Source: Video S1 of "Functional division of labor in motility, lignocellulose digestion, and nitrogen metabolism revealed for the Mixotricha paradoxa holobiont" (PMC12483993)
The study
The authors combine microscopy, the host transcriptome and the genomes of three bacterial symbionts to examine what each partner may contribute. Mixotricha paradoxa is a large parabasalid flagellate, about 300–500 µm long, from the hindgut of the termite Mastotermes darwiniensis. It has four flagella of its own, and most of its surface except the posterior region is covered with attached spirochetes and rod-shaped bacteria.

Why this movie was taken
It accompanies the introduction to locomotion in M. paradoxa. Gut content of a worker termite was suspended in solution U (Trager's) and filmed by differential interference contrast (Leica AM6000), with no fluorescent marker mentioned. The caption names M. paradoxa (top) and another parabasalid, Deltotrichonympha operculata (bottom), which has numerous flagella of its own. The frames seen show one undivided field without labels; whether top and bottom hold throughout is uncertain. No frame interval, playback speed or scale bar is given.

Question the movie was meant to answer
How does each of the two flagellates move through the suspended gut content, and how do their swimming styles compare?

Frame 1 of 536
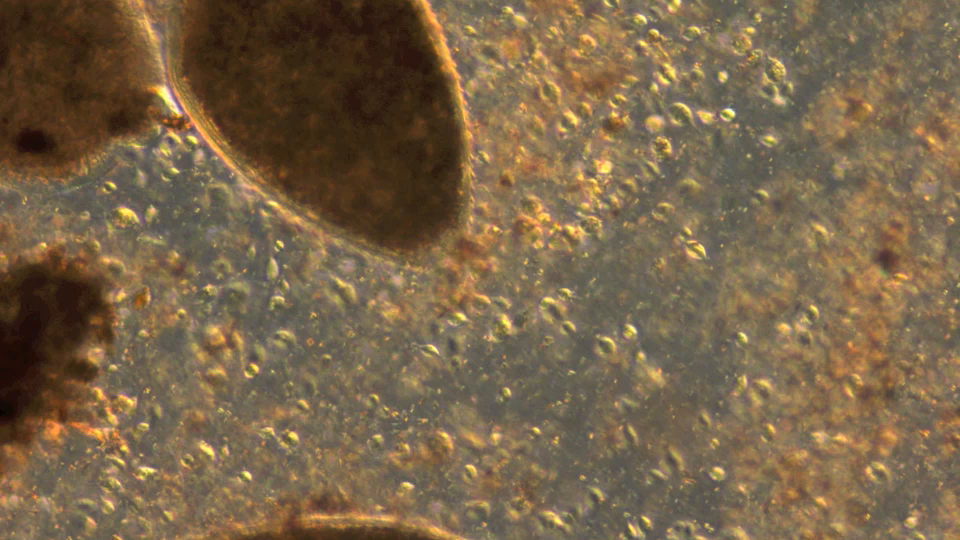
The system is the hindgut community of *Mastotermes darwiniensis*, where giant parabasalid flagellates take up wood fragments and ferment them, feeding their host. Swimming keeps such cells suspended in the gut and in contact with food. *Mixotricha* is unusual: earlier work attributes its propulsion mainly to thousands of attached spirochetes undulating in coordination, with its own four flagella thought to act in steering. *Deltotrichonympha* instead beats numerous flagella of its own. The movie therefore sets a bacterial motor against a eukaryotic one in the same fluid.

At the start, several giant cells lie among a dense crowd of much smaller bodies, probably small flagellates, bacteria and gut particles. The most complete giant has a smoothly tapered, rounded end and a dense, dark interior, probably packed with ingested wood. A thin fringe with fine, slanted projections lines its flank, consistent with a motile coat. It could be the bacterial carpet of *Mixotricha*, as the caption's placement would suggest, or flagella; this frame cannot settle which. It presses close to another giant, while a third shows only its curved margin. A ragged dark mass nearby may be wood debris or a damaged cell. A single frame cannot show whether any coat is beating or which way the cells are heading.

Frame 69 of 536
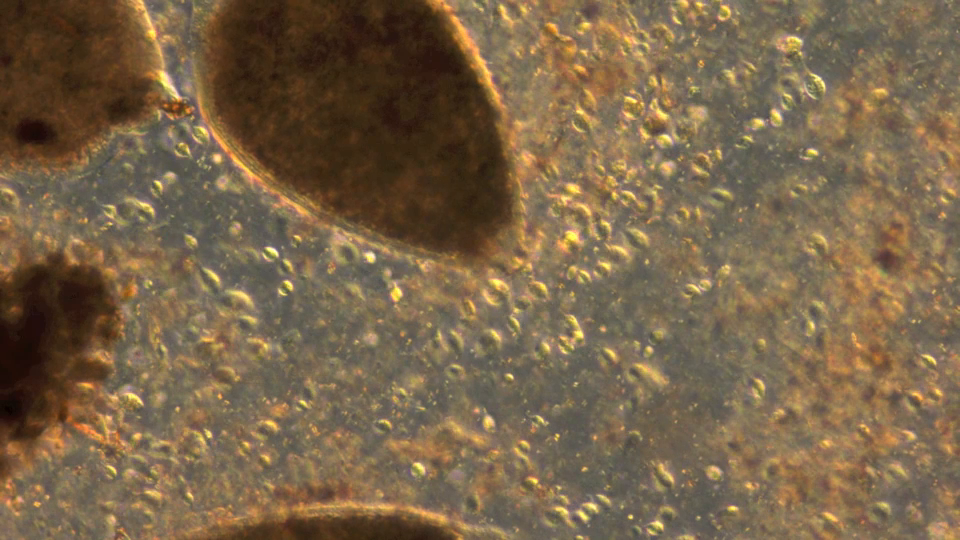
The most complete giant is now gliding and turning slowly: its rounded tip moves steadily toward open fluid and swings outward more than the rest of the visible body, opening a gap from its neighbour. The neighbour, the ragged mass and the distant debris barely shift, so the cell is moving through the suspension, not being carried by a drift of the whole field. Its outline stays almost unchanged while it moves, which argues against amoeboid crawling and fits thrust from the surface.

The fringe along its flank is beating and probably supplies that thrust. Its fine teeth shift from frame to frame as a train of evenly spaced crests, about one thirtieth of the visible body length apart, while the fluid farther out carries no such pattern. Neighbouring motile elements are therefore moving slightly out of phase, and many small strokes add up to a slow, even glide. The crests seem to run toward the leading tip, but frames this sparse can reverse the apparent direction of a fast wave. The waves alone do not separate spirochetes from host flagella.

Small bodies near the advancing flank and tip are probably being stirred by the coat, although some may swim themselves.

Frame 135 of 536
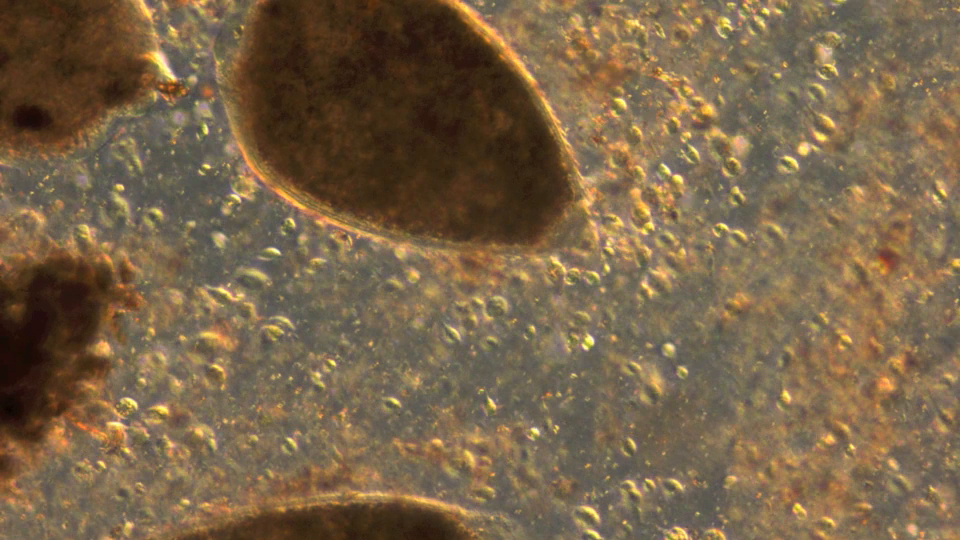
The giant keeps turning as it advances: its tapered end swings outward farther than the visible body behind it, and the gap to its almost stationary neighbour widens steadily, with no lurch or pause. Such even motion suggests that the surface drive runs continuously, with somewhat unequal thrust on the two sides or steering near the tip; drag from the hidden part of the body could also turn it.

A pale cap now emerges beyond the dark interior at the leading tip. It is probably the anterior pole, with cytoplasm free of wood particles, brought into view as the cell rolls or shifts in focus. The same study's close view of *Mixotricha* shows just such a clear anterior cone ahead of the dark contents, so the cap favours that species, although a specialised front end alone does not prove it. Along the outer flank, the coat forms regular, slanted, tooth-like crests near the tip, and these crests travel along the fringe as a metachronal wave. The true direction stays uncertain because a fast wave can appear reversed between frames.

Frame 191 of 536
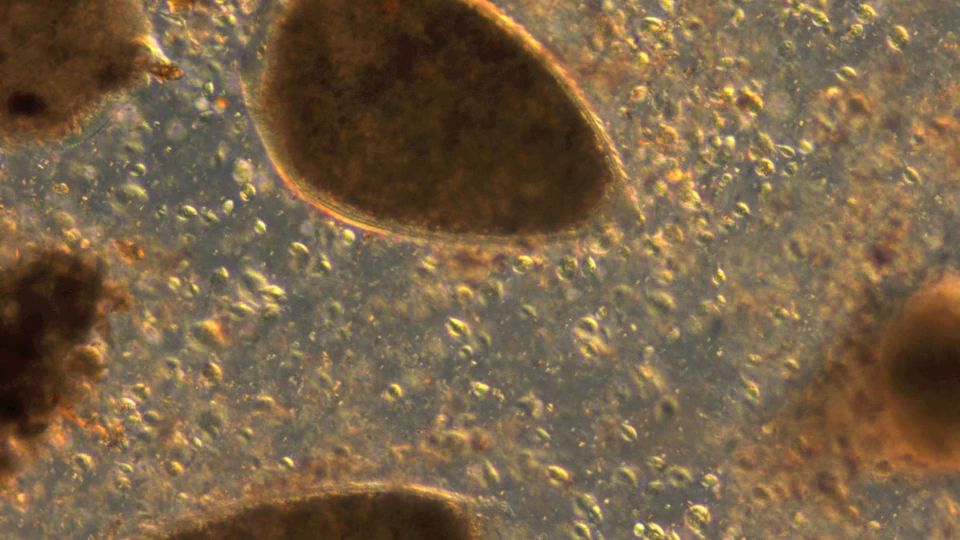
A second giant cell now swims in from the far side of the field, into the open fluid beyond the first. It appears as a vague shadow and becomes a smooth, rounded dome over the interval, while debris beside it stays nearly in place, so it is probably driving itself rather than drifting. It lies outside the focal plane, so its coat, species and true speed cannot be judged.

The first giant continues its slow advance and outward swing. Its dark end changes from angular to rounder, probably as the cell rolls, since the rest of the outline holds its shape. The coat on its outer flank now runs past the dark interior, bordering the pale cap. This is the coated edge of the clear anterior cone seen side-on, as in the study's close view of *Mixotricha*, so the overhang does not call for long flagella. Crests pass along this flank very regularly now, about a thirtieth of the visible body length apart, with roughly a fifth of a cycle between successive distinct frames unless the wave is too fast for them. A short, bristly, wave-bearing coat fits the spirochete carpet. Small bodies ahead of the tip are probably moved by flow as well as their own swimming.

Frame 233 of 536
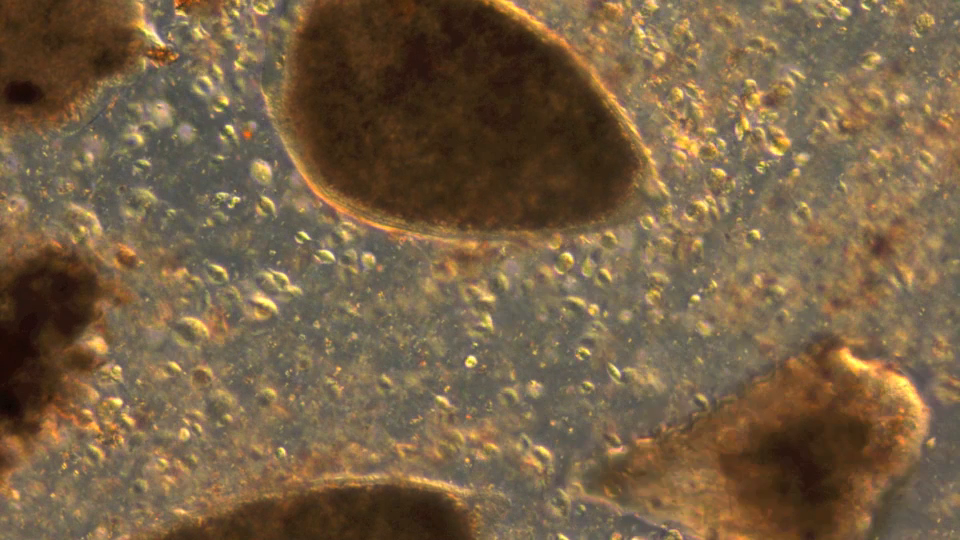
The incoming giant drives across the field with its tapered end leading, covering several times the distance of the first giant, while a dark speck beside its path barely moves. That contrast points to active swimming, not drift. The rounded dome described earlier was mainly its wide, dark rear half. As the cell comes into focus, it proves to be pear-shaped, with a paler, narrow front and its dark material, probably ingested wood, held behind. This division fits parabasalids that take in wood at the rear, although no uptake is visible.

Its speed and its ragged flank identify it as probably *Deltotrichonympha*. The study's caption describes that species as the faster swimmer, driven by its own numerous flagella, and places it below the slow *Mixotricha*. The leading flank carries uneven projections that may be flagella or bundles of them, whereas the rounded rear looks barer, so a bare rear is not special to *Mixotricha*.

The first giant, probably *Mixotricha*, continues its slow glide. Waves still run along its outer coat, which stays close to the cell surface. The pale layer between its coat and dark interior is probably clear cytoplasm.

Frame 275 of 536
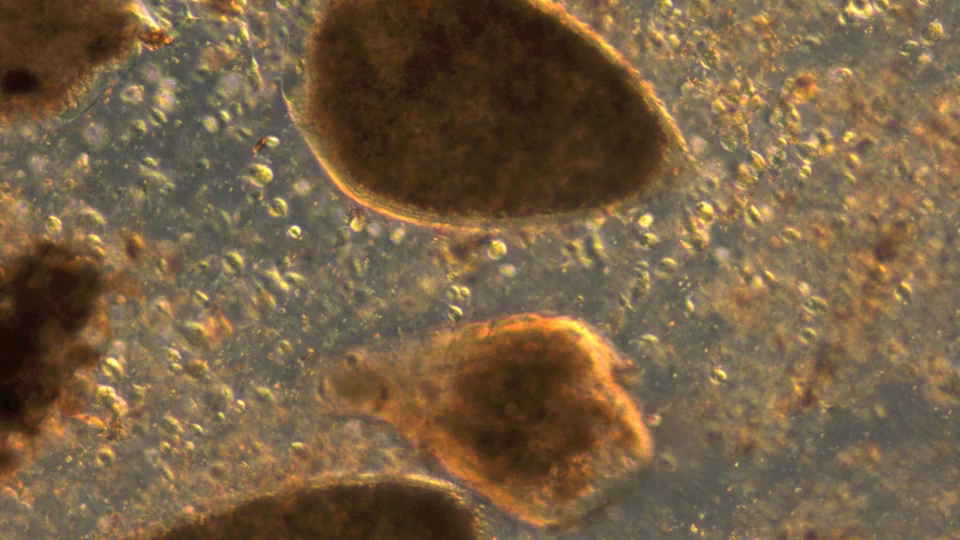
The pear-shaped giant, probably *Deltotrichonympha*, keeps swimming narrow end first and turns away from the giant lying in its path, skirting that cell's margin, which does not shift. Its front was angled toward the obstacle and now points away. Uneven beating of flagella around its front could steer it, but contact or fluid squeezed between the two cells could also deflect it.

Its body is not rigid. The blunt rear goes from rounded to lobed and notched, and the front narrows into a neck ending in a small knob, probably the cap-like front end that gives *operculata* its name. Rolling of an uneven body explains some of this, but a soft cortex may also be bending. Midway, fine cross-striations and a scalloped flank appear on the front half. They fit ordered rows of flagella, which supports the *Deltotrichonympha* reading.

The first giant, probably *Mixotricha*, holds its smooth shape and glides onward, covering only roughly a tenth of that distance.

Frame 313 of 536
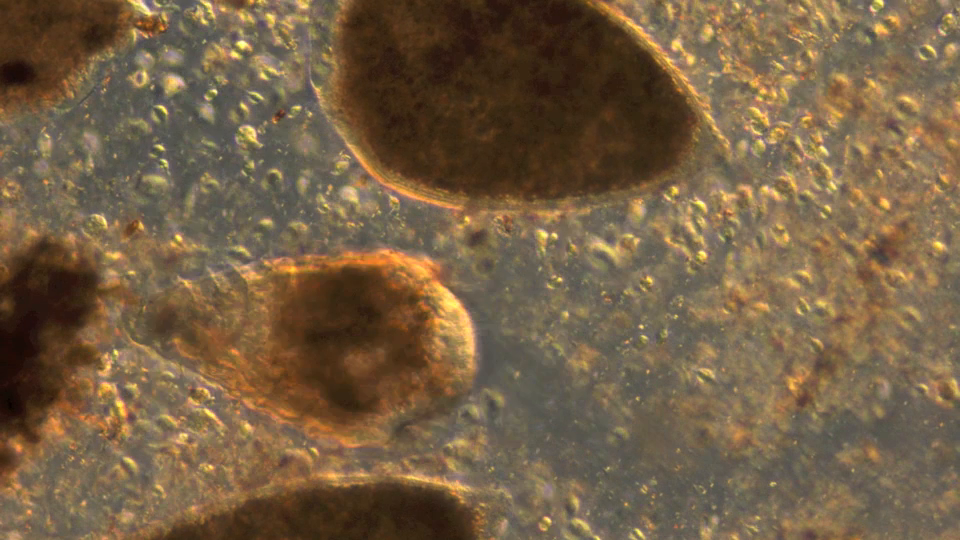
The pear-shaped giant, probably *Deltotrichonympha*, swims clear of the cell it had been skirting and then straightens out. Its path first angles away from that neighbour, then levels off, and it keeps an even pace with the narrow end leading until its tip nears the ragged dark mass. Such continuous travel, without jerks, fits many small surface motors working together.

Its lobed, notched rear becomes a smooth dome over the same stretch. A pale cap spreads into view there as the dark contents, probably wood, shift within the outline, so the cell is probably rolling about its long axis, while a soft body recovering its shape may add to this. The cap's edge is smooth, whereas tufted, scalloped projections line the flank and coarse ridges cross the front. These are probably flagella working in coordinated groups along their rows, with few or none on the rear cap.

The first giant, probably *Mixotricha*, glides the opposite way, covering roughly a fifth of that distance with its outline fixed, while small crests keep passing along its coat.

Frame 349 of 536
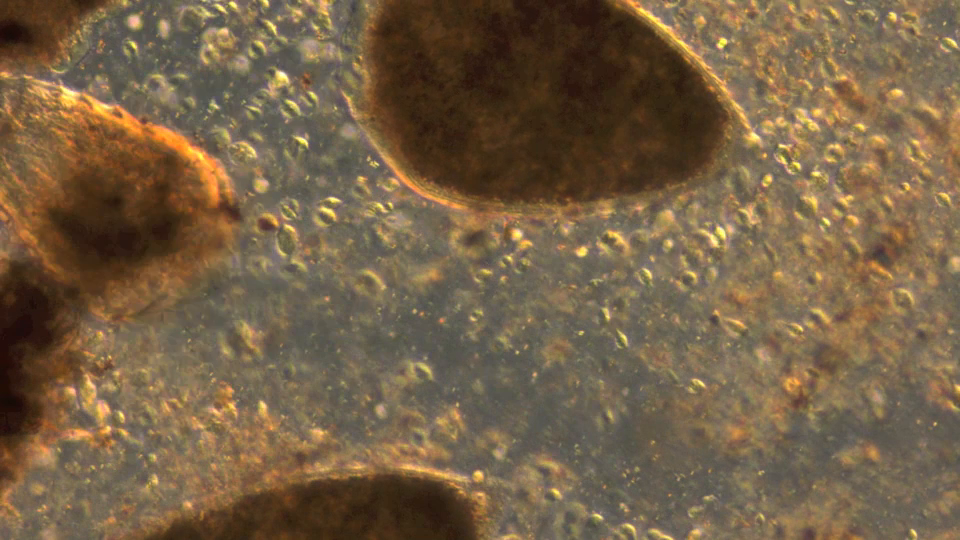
The pear-shaped giant, probably *Deltotrichonympha*, meets the ragged mass and steers around it without stopping. Its neck presses beside or over the mass, its pace dips slightly, and then its front swings away and the whole body pivots onto the new heading, speeding up as it clears. The new course takes it against the giant that had lain almost still since the start, and that cell is now displaced abruptly, moving farther in the last few frames than in the whole movie before. Pressure or flow from the swimmer probably shoves it.

The swimmer's surface shows how it pushes. Sinuous threads appear lengthwise along its flank, probably its flagella or bundles of them sweeping back over the body. A small round particle is drawn in near the front, then travels along this flank toward the rear, moving backward even against the surroundings while the cell goes forward, and is left behind near the rear. Passive debris would tend to be dragged along with a moving body, so the flagella are probably driving fluid backward, with little drive at the posterior.

The first giant, probably *Mixotricha*, glides on, shape fixed, covering roughly a sixth of that distance.

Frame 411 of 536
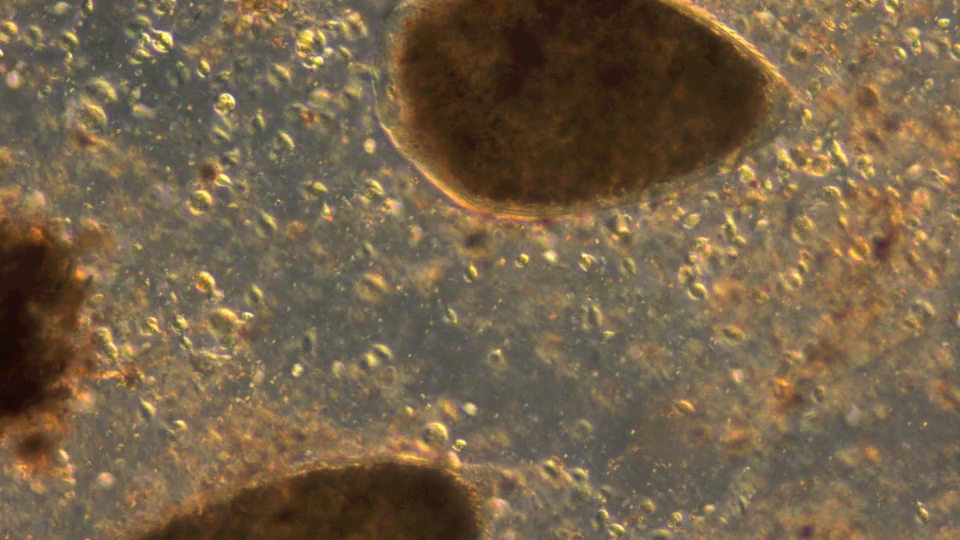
The pear-shaped giant, probably *Deltotrichonympha*, swims out of the field early in the interval, its broad rear passing last with no sign of slowing. The neighbouring giant it had met is displaced out of view just before it, so a strong swimmer can shift cells of its own size. Its departure shows how fluid responds at this scale: a dark particle behind the rear is drawn after the cell, then almost stops once the cell has gone. Viscosity damps the wake almost at once, so a swimmer like this probably cannot coast and its flagella must work continuously to keep it moving. The ragged mass also seems to shift slightly along the departing cell's path, then stays put, which fits passive debris or a dead cell.

The first giant, probably *Mixotricha*, keeps gliding slowly, narrow end leading, at about a tenth or less of the other's pace, with small waves still running along its coat. This contrast agrees with the caption's account of slow spirochete-driven and faster flagellar swimming. Load, health or contact with the glass could widen it, so two cells do not give the true ratio.

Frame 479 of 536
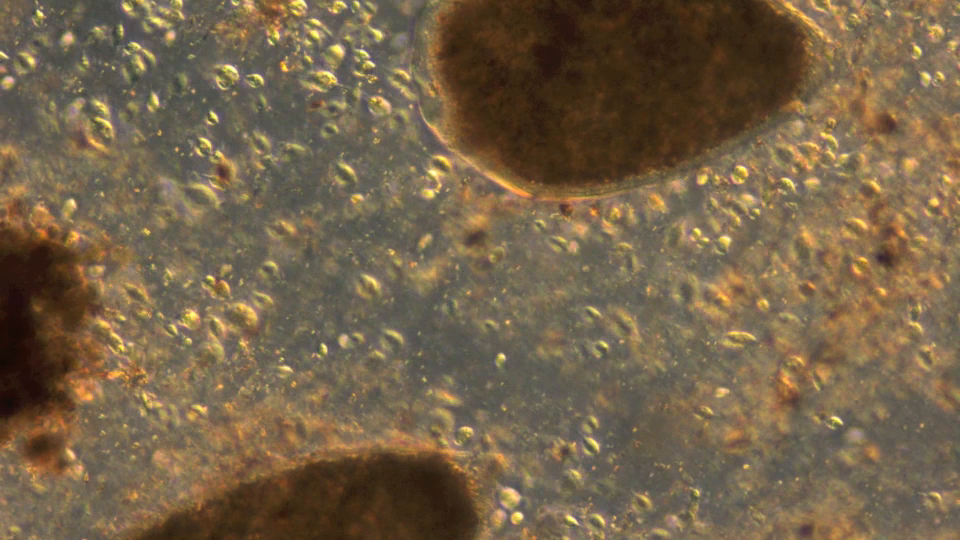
The remaining mobile giant, probably *Mixotricha*, keeps its slow glide, narrow end leading, and also edges away from the open fluid beside it. It advances roughly a tenth of its visible body length, at an even pace. A dark, blurred particle near its flank does not move at all as the cell passes, so it probably lies on the glass and says little about flow. A speck against the flank instead goes forward with the cell, so it is probably stuck to the surface or dragged along.

The cell's dark rear flattens and begins to dent near the rim, and its front looks blunter, which fits slow rolling. The rear rim is a smooth line enclosing a pale, granular layer, so this end carries clear cytoplasm under a bare cortex, as expected for the *Mixotricha* posterior, which lacks the bacterial coat.

Small bodies gather behind the rear. They may be drawn into its wake, but neighbours shift in different directions, so many are probably small flagellates swimming themselves. The partly hidden giant creeps only slightly farther into view, at about a quarter of the other's pace.

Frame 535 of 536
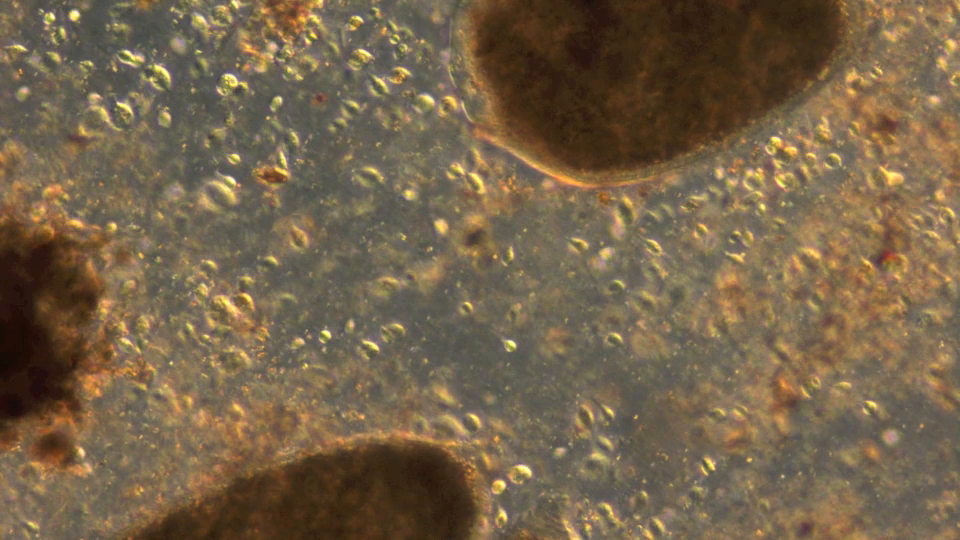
The remaining mobile giant, probably *Mixotricha*, keeps gliding slowly, quickening slightly if anything, while its rear surface folds. Early in the interval the smooth rim draws in at one point until dark contents reach the edge, splitting the pale layer in two. The notch then persists and travels with the cell. The pale layer therefore behaves like clear cytoplasm under a soft cortex, at an end with no visible bristly coat. This matches the *Mixotricha* posterior, which lacks attached bacteria and is thought by the authors to take in wood. The fold could begin such uptake, but no particle enters; wispy debris tugging there, or rolling, could also explain it.

A speck beneath the rear margin moves forward with the cell, while a darker particle farther out stays put. The speck is probably stuck to the surface or dragged by viscous fluid, so it does not show the rearward transport seen along the probable *Deltotrichonympha*. The still particle is probably on the glass and does not test the flow. This stretch shows steady gliding together with a local change in the rear cortex, and nothing in it links the two.

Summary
Giant parabasalids in *Mastotermes* hindguts ferment wood and must swim through viscous, crowded fluid, where coasting is negligible and the surface drive must work continuously. From frame 1 onward, a large, smooth ovoid cell glides slowly, narrow end leading, while waves run along its fringe. It turns gradually and advances roughly one visible body length by frame 535. A pear-shaped cell enters around frames 153–191, swims roughly six to ten times faster, skirts another giant (275), bends around a ragged mass and displaces a second giant (313–360), and exits before 411. The ovoid cell folds its rear between frames 479 and 535.

The ovoid is probably *Mixotricha*: its short bristly coat, layered edge, clear anterior cone and bare smooth rear match the study's close view and description. The pear-shaped cell is probably *Deltotrichonympha*: its terminal knob, striated front and wavy flank threads fit many rows of flagella. The caption's top–bottom order and its slow–fast contrast agree. The frames carry no labels, so both identities remain probable.

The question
The movie answers this largely. The ovoid cell, probably *Mixotricha*, glides slowly and evenly with a nearly fixed outline (frames 1–411, with rear folding by 535). The pear-shaped cell, probably *Deltotrichonympha*, swims much faster, changes heading around obstacles and alters its outline, partly by rolling (frames 191–349). Both travel narrow end first without jerks, which fits many small motors acting together.

Crests about a thirtieth of the visible body length apart travel along the ovoid's coat, most clearly in frames 135–349, so its coat beats in a coordinated way. Individual spirochetes and flagella are not resolved, and assigning propulsion to them rests on the authors' account. With one clear swimmer of each type, no scale or frame interval, the speed ratio cannot be generalised to the species.

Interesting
First, the ovoid's coat carries a metachronal wave whose crests seem to move toward the leading tip, whereas in the study's close-up of *Mixotricha* they seem to move rearward. Confidence is high that waves travel, low for direction, because sparse frames can reverse it. High-speed imaging would settle it and show whether wave speed sets swimming speed.

Second, a particle moved rearward along the pear-shaped cell's flank (frames 321–345) and was left behind near its rear, whereas a speck beside the ovoid went forward with the cell. The flagella may pump fluid strongly along the flank and little at the rear. Confidence is low to moderate, since only one particle was followed. Tracer beads could map the flow around both species.

Third, the ovoid's smooth rear drew inward and kept a notch (479–535). This could be an early step in wood uptake at the uncoated posterior. Confidence is low: no particle entered, and rolling or tugging debris could explain it. Labelled wood particles, followed with and without actin inhibitors, would test it.

